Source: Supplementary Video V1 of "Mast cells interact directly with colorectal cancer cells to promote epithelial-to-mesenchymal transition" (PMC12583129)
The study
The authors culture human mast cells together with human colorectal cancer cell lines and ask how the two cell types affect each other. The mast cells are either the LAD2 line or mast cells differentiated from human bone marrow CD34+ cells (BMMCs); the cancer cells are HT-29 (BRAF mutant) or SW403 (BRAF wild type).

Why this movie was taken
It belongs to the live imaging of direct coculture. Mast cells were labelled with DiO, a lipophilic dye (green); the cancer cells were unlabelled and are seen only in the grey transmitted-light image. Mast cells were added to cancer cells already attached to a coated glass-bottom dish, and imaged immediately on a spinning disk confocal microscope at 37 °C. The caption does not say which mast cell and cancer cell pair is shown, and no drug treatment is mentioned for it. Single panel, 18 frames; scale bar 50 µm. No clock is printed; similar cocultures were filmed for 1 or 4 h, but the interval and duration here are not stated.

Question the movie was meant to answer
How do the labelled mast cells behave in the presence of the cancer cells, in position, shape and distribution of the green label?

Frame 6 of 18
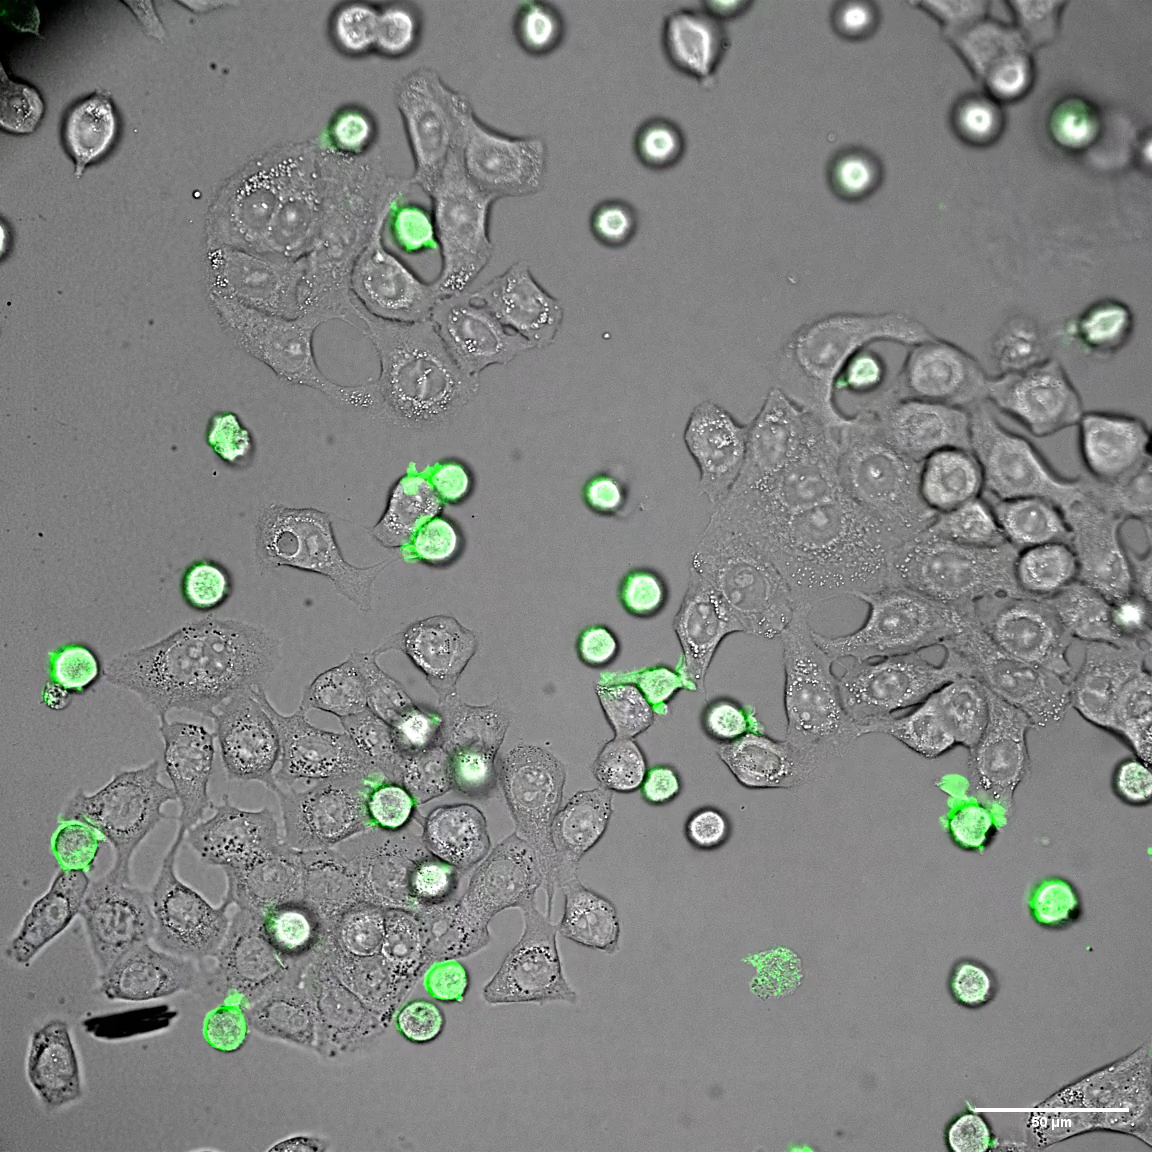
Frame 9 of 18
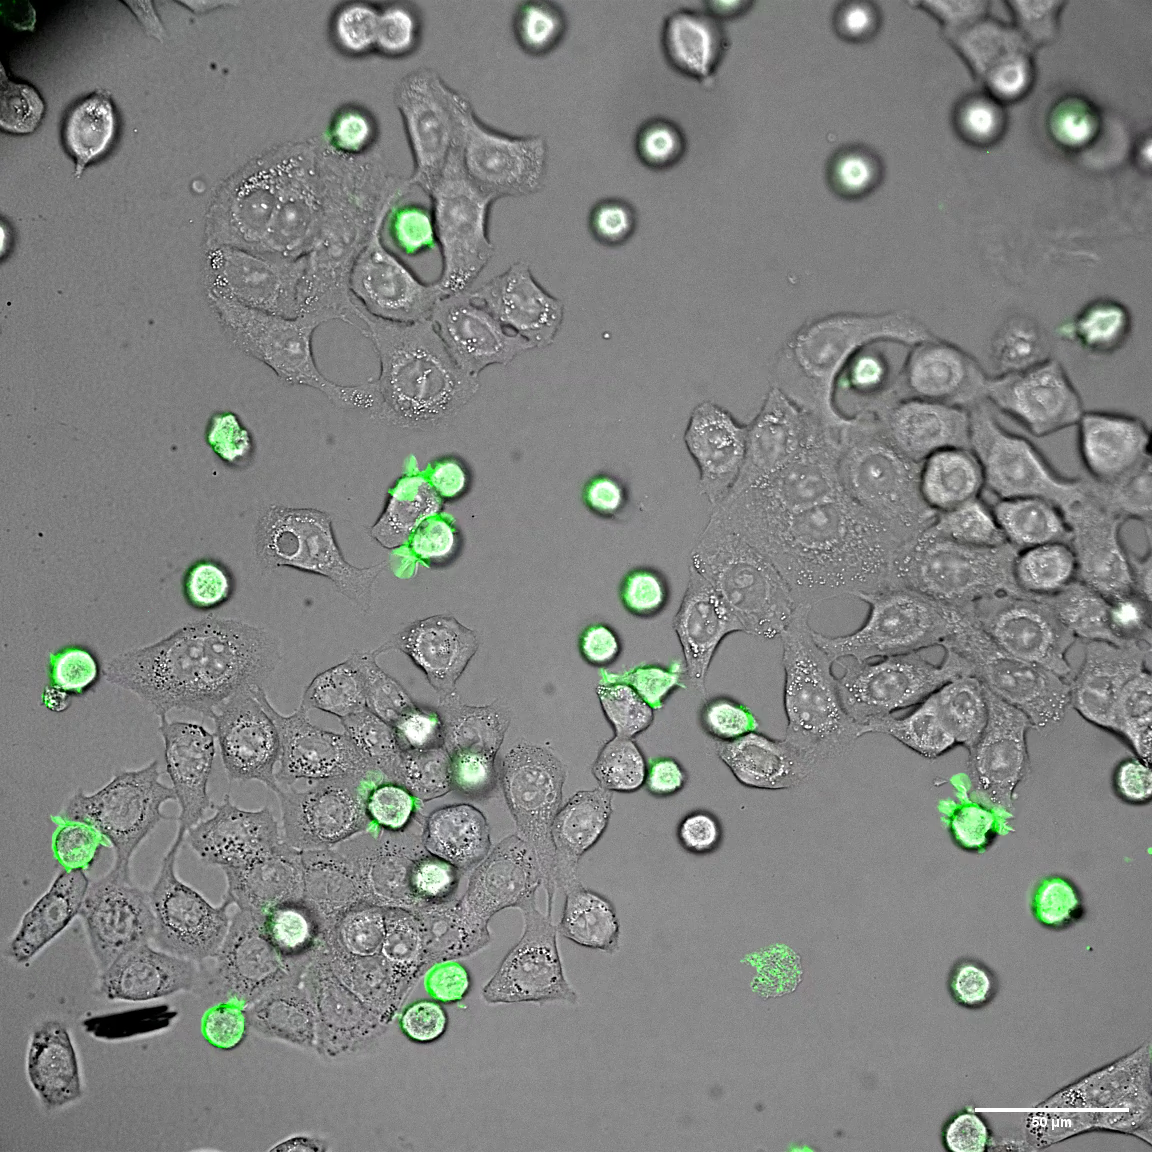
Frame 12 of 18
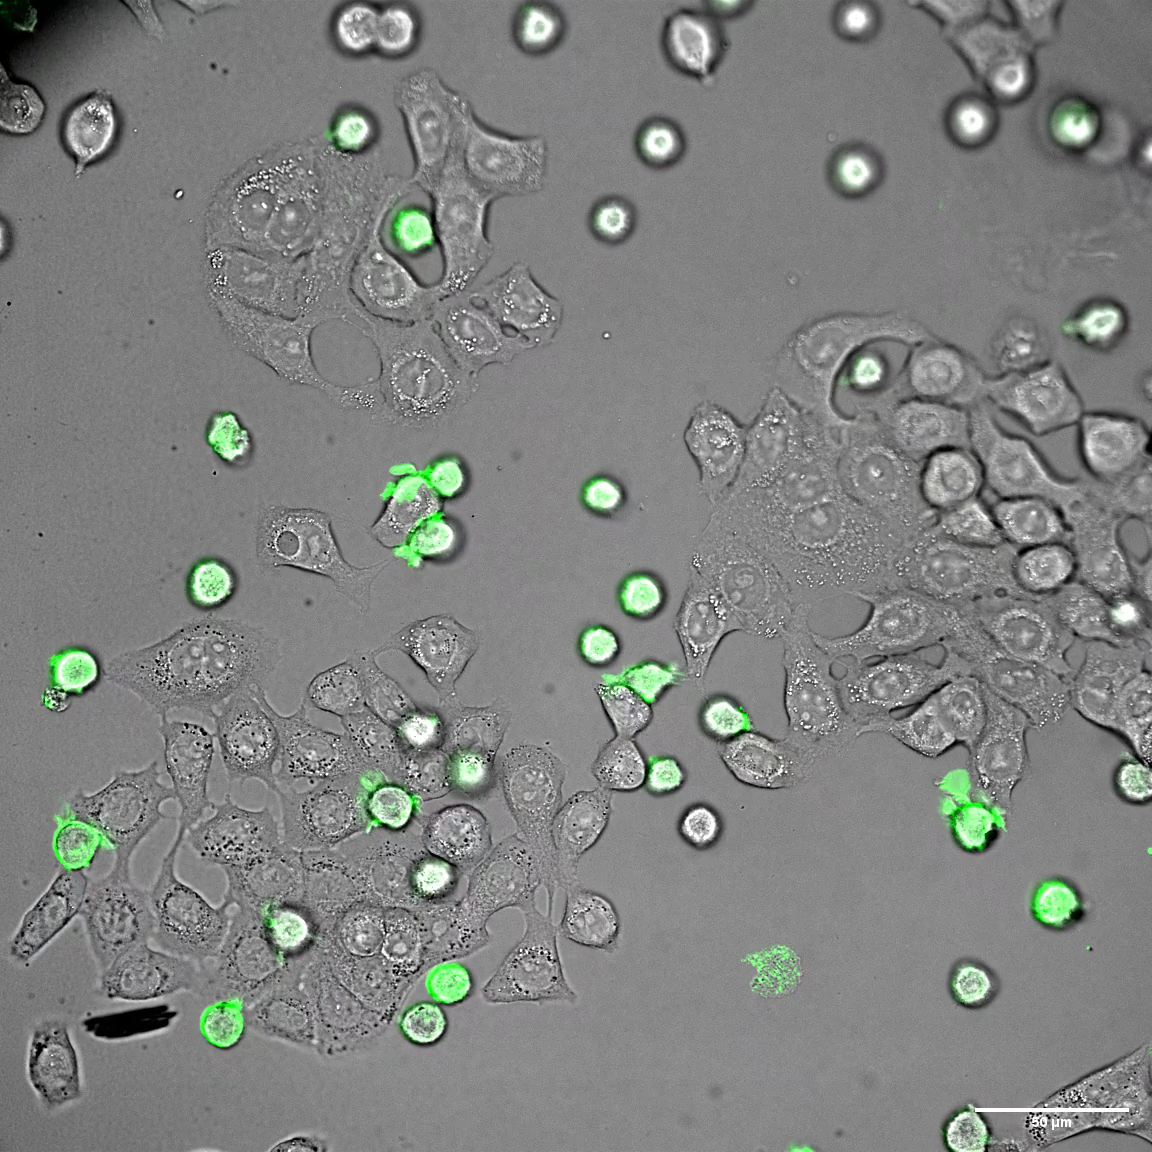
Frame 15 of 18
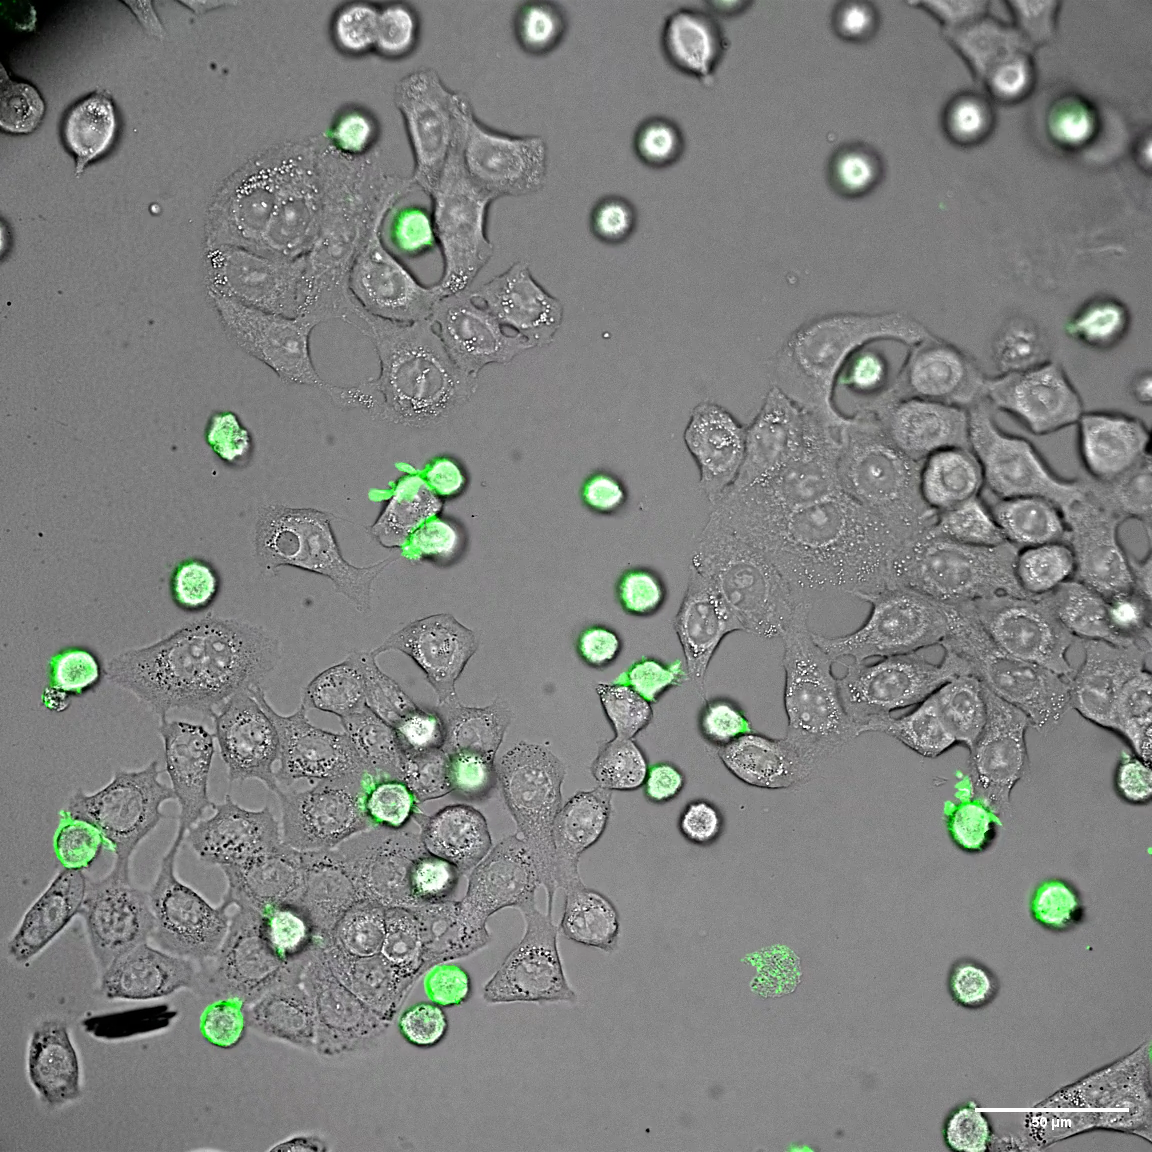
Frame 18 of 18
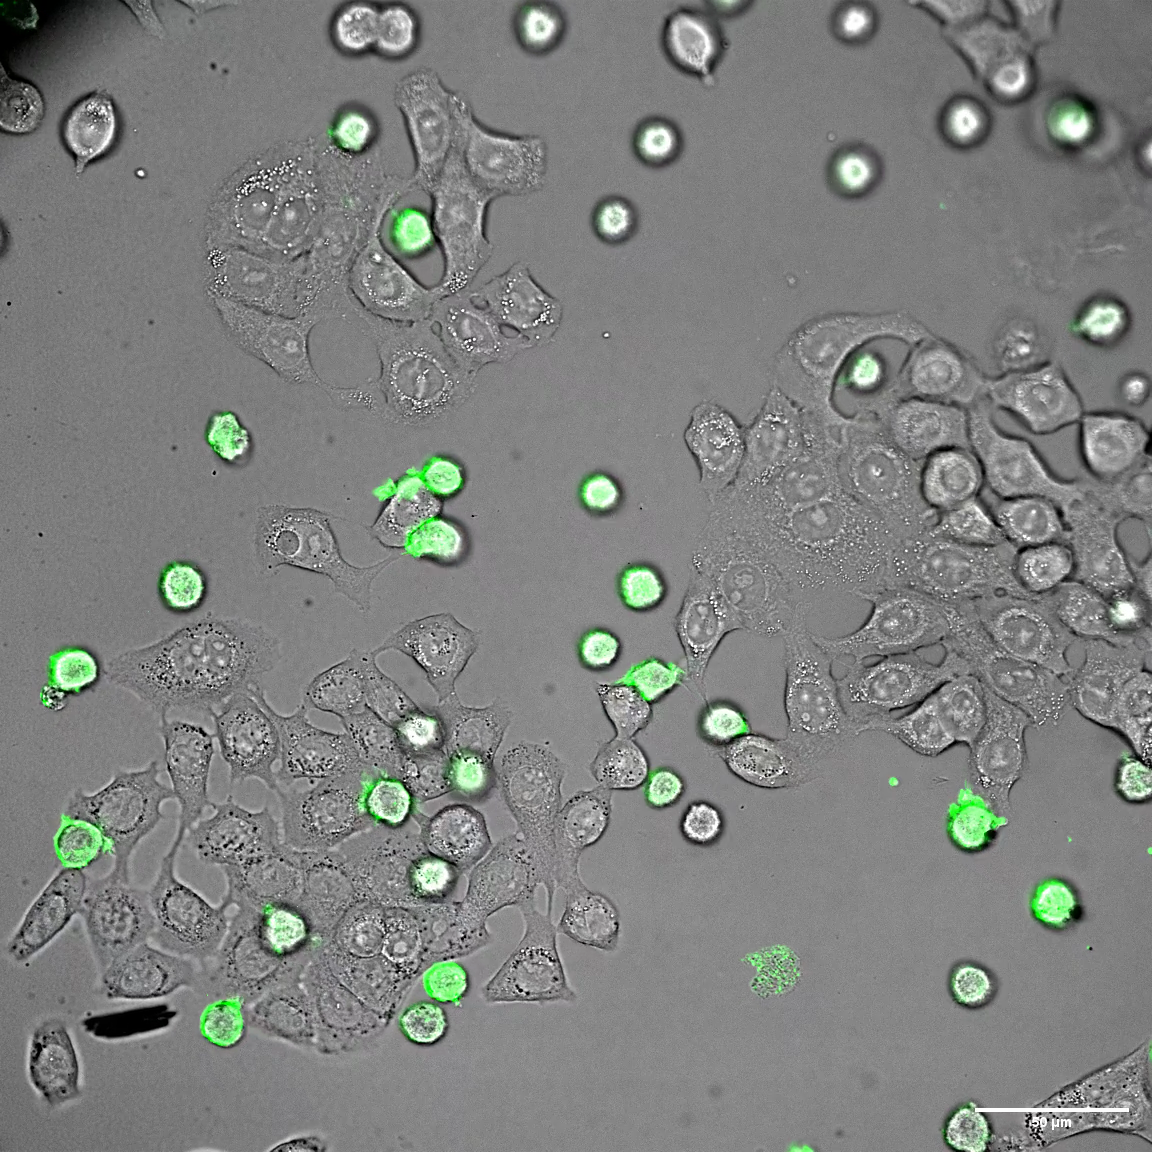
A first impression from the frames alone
One mast cell keeps a sheet on the cancer cell while its neighbour's fan onto glass collapses. Seen: the upper mast cell advances a DiO-labelled sheet over the cancer cell around frames 5-9. It keeps that sheet to the end while the lobes beyond the margin change shape: an upright lobe tips sideways, and a club-shaped process later becomes a ragged patch. The lower mast cell on the same target pushes a broad fan onto the glass (frames 7-9), which narrows to a finger at 10-11 and is then folded in. Established: lamellar protrusions persist when adhesion anchors them and otherwise fold back. Inference: ligands on the cancer cell may stabilise mast cell membrane selectively, giving a large, asymmetric, immune-synapse-like covering from a body that hardly moves. One pair of cells cannot separate substrate effects from differences between the two mast cells.

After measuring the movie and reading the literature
A mast cell sheet stays on a cancer cell
One mast cell spreads a thin sheet across the image of a cancer cell and holds its edge nearly still while its free flaps keep waving; mast cell membrane over cancer cells was quieter than free flaps in all five patches measured, but four of the five lost much of their area and a mast cell flat on bare glass was also still, so nothing shows that the cancer cell itself is what holds the sheet.

What is not shown comes first. No z-stack, adhesion marker or blocker accompanies this movie, so neither the cause of the stable sheet nor which face of the cancer cell it touches can be tested. The in-movie test for a special role of the cancer cell came out mixed.

Two mast cells hold one isolated HT-29 cell; the supplement names bone-marrow-derived mast cells as the partner. From about frame 4 the upper mast cell pushes a dye-labelled sheet across the image of the cancer cell. The sheet grows from 75 to 412 px by frame 10, about 44 µm², and loses 30% by frame 18. From frame 9 its free edge moves 0.6 px per frame, net -1 px, while four free tips move 1.6-2.8. The neighbour's ribbed fan peaks at frame 9, narrows to a finger and folds in, 771 to 145 px. Drift, bleaching and threshold do not explain this. The first reader's description holds, with the amendment that the sheet shrinks. Because quiet sheet and restless flaps share one body, a difference between two mast cells is not needed. Anchorage of this one sheet is the simplest inference.

Does cancer-cell surface stabilise mast cell membrane in general? I measured five hand-picked patches over cancer cells and four free flaps. In frames 9-18 all five patches turn over less (0.04-0.24 per frame) than all four flaps (0.29-0.36), and four of five have calmer edges. Some boxes contain steady body rim, which helps this contrast. Against it, four of five patches lose 40-86% of their area, including one on the same target, and one mast cell flat on bare glass is stiller than the sheet (overlap 0.96 against 0.74). From frame 9 that neighbouring patch and the sheet lose the same 24%. The fans look as if they stand in the medium, so the contrast may simply be attached against free membrane.

The paper reports contact and extensions, cites this video, and proposes LFA-1/ICAM-1. Figs 3, 4, 6 and 7, all viewed, show no protrusion dynamics. Images S3O and S4A-D could not be opened. The nearest separate paper opened, PMC9220880, describes IgE-sensitised human mast cells spreading across breast cancer cells. What is left is one measured example of a known kind. Z-stacks over many contacts, with LFA-1 blocked, would decide whether it is more.

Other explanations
(1) Attached membrane against free ruffle, on any surface. For: fans on 'glass' show ribs and folds in transmitted light, so may stand in the medium; 1 of 1 flat cell on bare glass is still. Against: nothing decisive. About 55%, overlapping the best explanation.
(2) The sheet lies UNDER the cancer cell, against poly-D-lysine glass. For: sheet and outside flaps look similarly sharp although the cancer cell is tall and refractive. Against: its margin is not visibly lifted. No z-stack; about 25%.
(3) Steric trapping between cells, no ligand: low turnover over cancer cells (5 of 5) would also follow. About 15%.
(4) Dye moved into the cancer cell membrane. Against: sharp edge, continuous with the mast cell neck, no spread over frames 9-18. About 5%.
(5) Drift, bleaching or threshold: drift at most 0.1 px; contrast holds at three thresholds; body green dips by about 10-25% then partly recovers. Under 3%; a slow focus change could add to the sheet's 30% area loss.
(6) Choice of boxes: the five patches and four flaps were picked by eye and drawn by hand, with some steady body rim inside. This could create part of the 5-of-5 turnover contrast but not the sheet-edge measurement. About 30% for the survey, low for the sheet.

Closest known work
Nearest opened besides the source: PMC9220880 (passages). Human mast cells sensitised with tumour IgE on HER2 breast cancer cells 'spread across and into the cancer cells', with time-lapse. Same: mast cell spreading over a cancer cell. Differs: IgE-driven, nanotubes and killing; in the passages read, no protrusion persistence or comparison with glass. Left as new: one measured example, without any described IgE step, of a sheet kept quiet while the same cell's free flaps move.
PMC12583129 (source, opened): contact, extensions and LFA-1/ICAM-1 role stated; sheet persistence absent.
PMC7407199 (opened, passages): fibroblast lamellipodia and adhesion; background only.
Listings only, not opened: PMC13187322 (CAR T-cell protrusions on breast cancer cells), PMC6663088 (RBL FcεRI synapse on bilayers), PMC3791455 (macrophage lamellipodium under bacteria).

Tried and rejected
First crop missed the upper mast cell, replaced in a check. Drift, duplicates, bleaching and threshold rejected as the cause. Body-centroid tracking failed (frames 1 and 5 caught other objects) and is not used. Mask overlap favours the sheet because part of its border is a drawn outline, so its free edge was tracked. In a check the sheet's tall box catches the lower mast cell in frames 9-10, inflating its edge step to 1.19; a check is the cleaner value. My first reading, that other patches over cancer cells refute stabilisation, was too strong: they shrink but turn over more slowly than free flaps, and overlap at lag 4 was 0.71 and 0.77 for two of them, like the sheet's 0.74. Ten searches turned up no measured lifetimes of mast cell protrusions on tumour cells against glass; absence from ten searches is weak evidence.

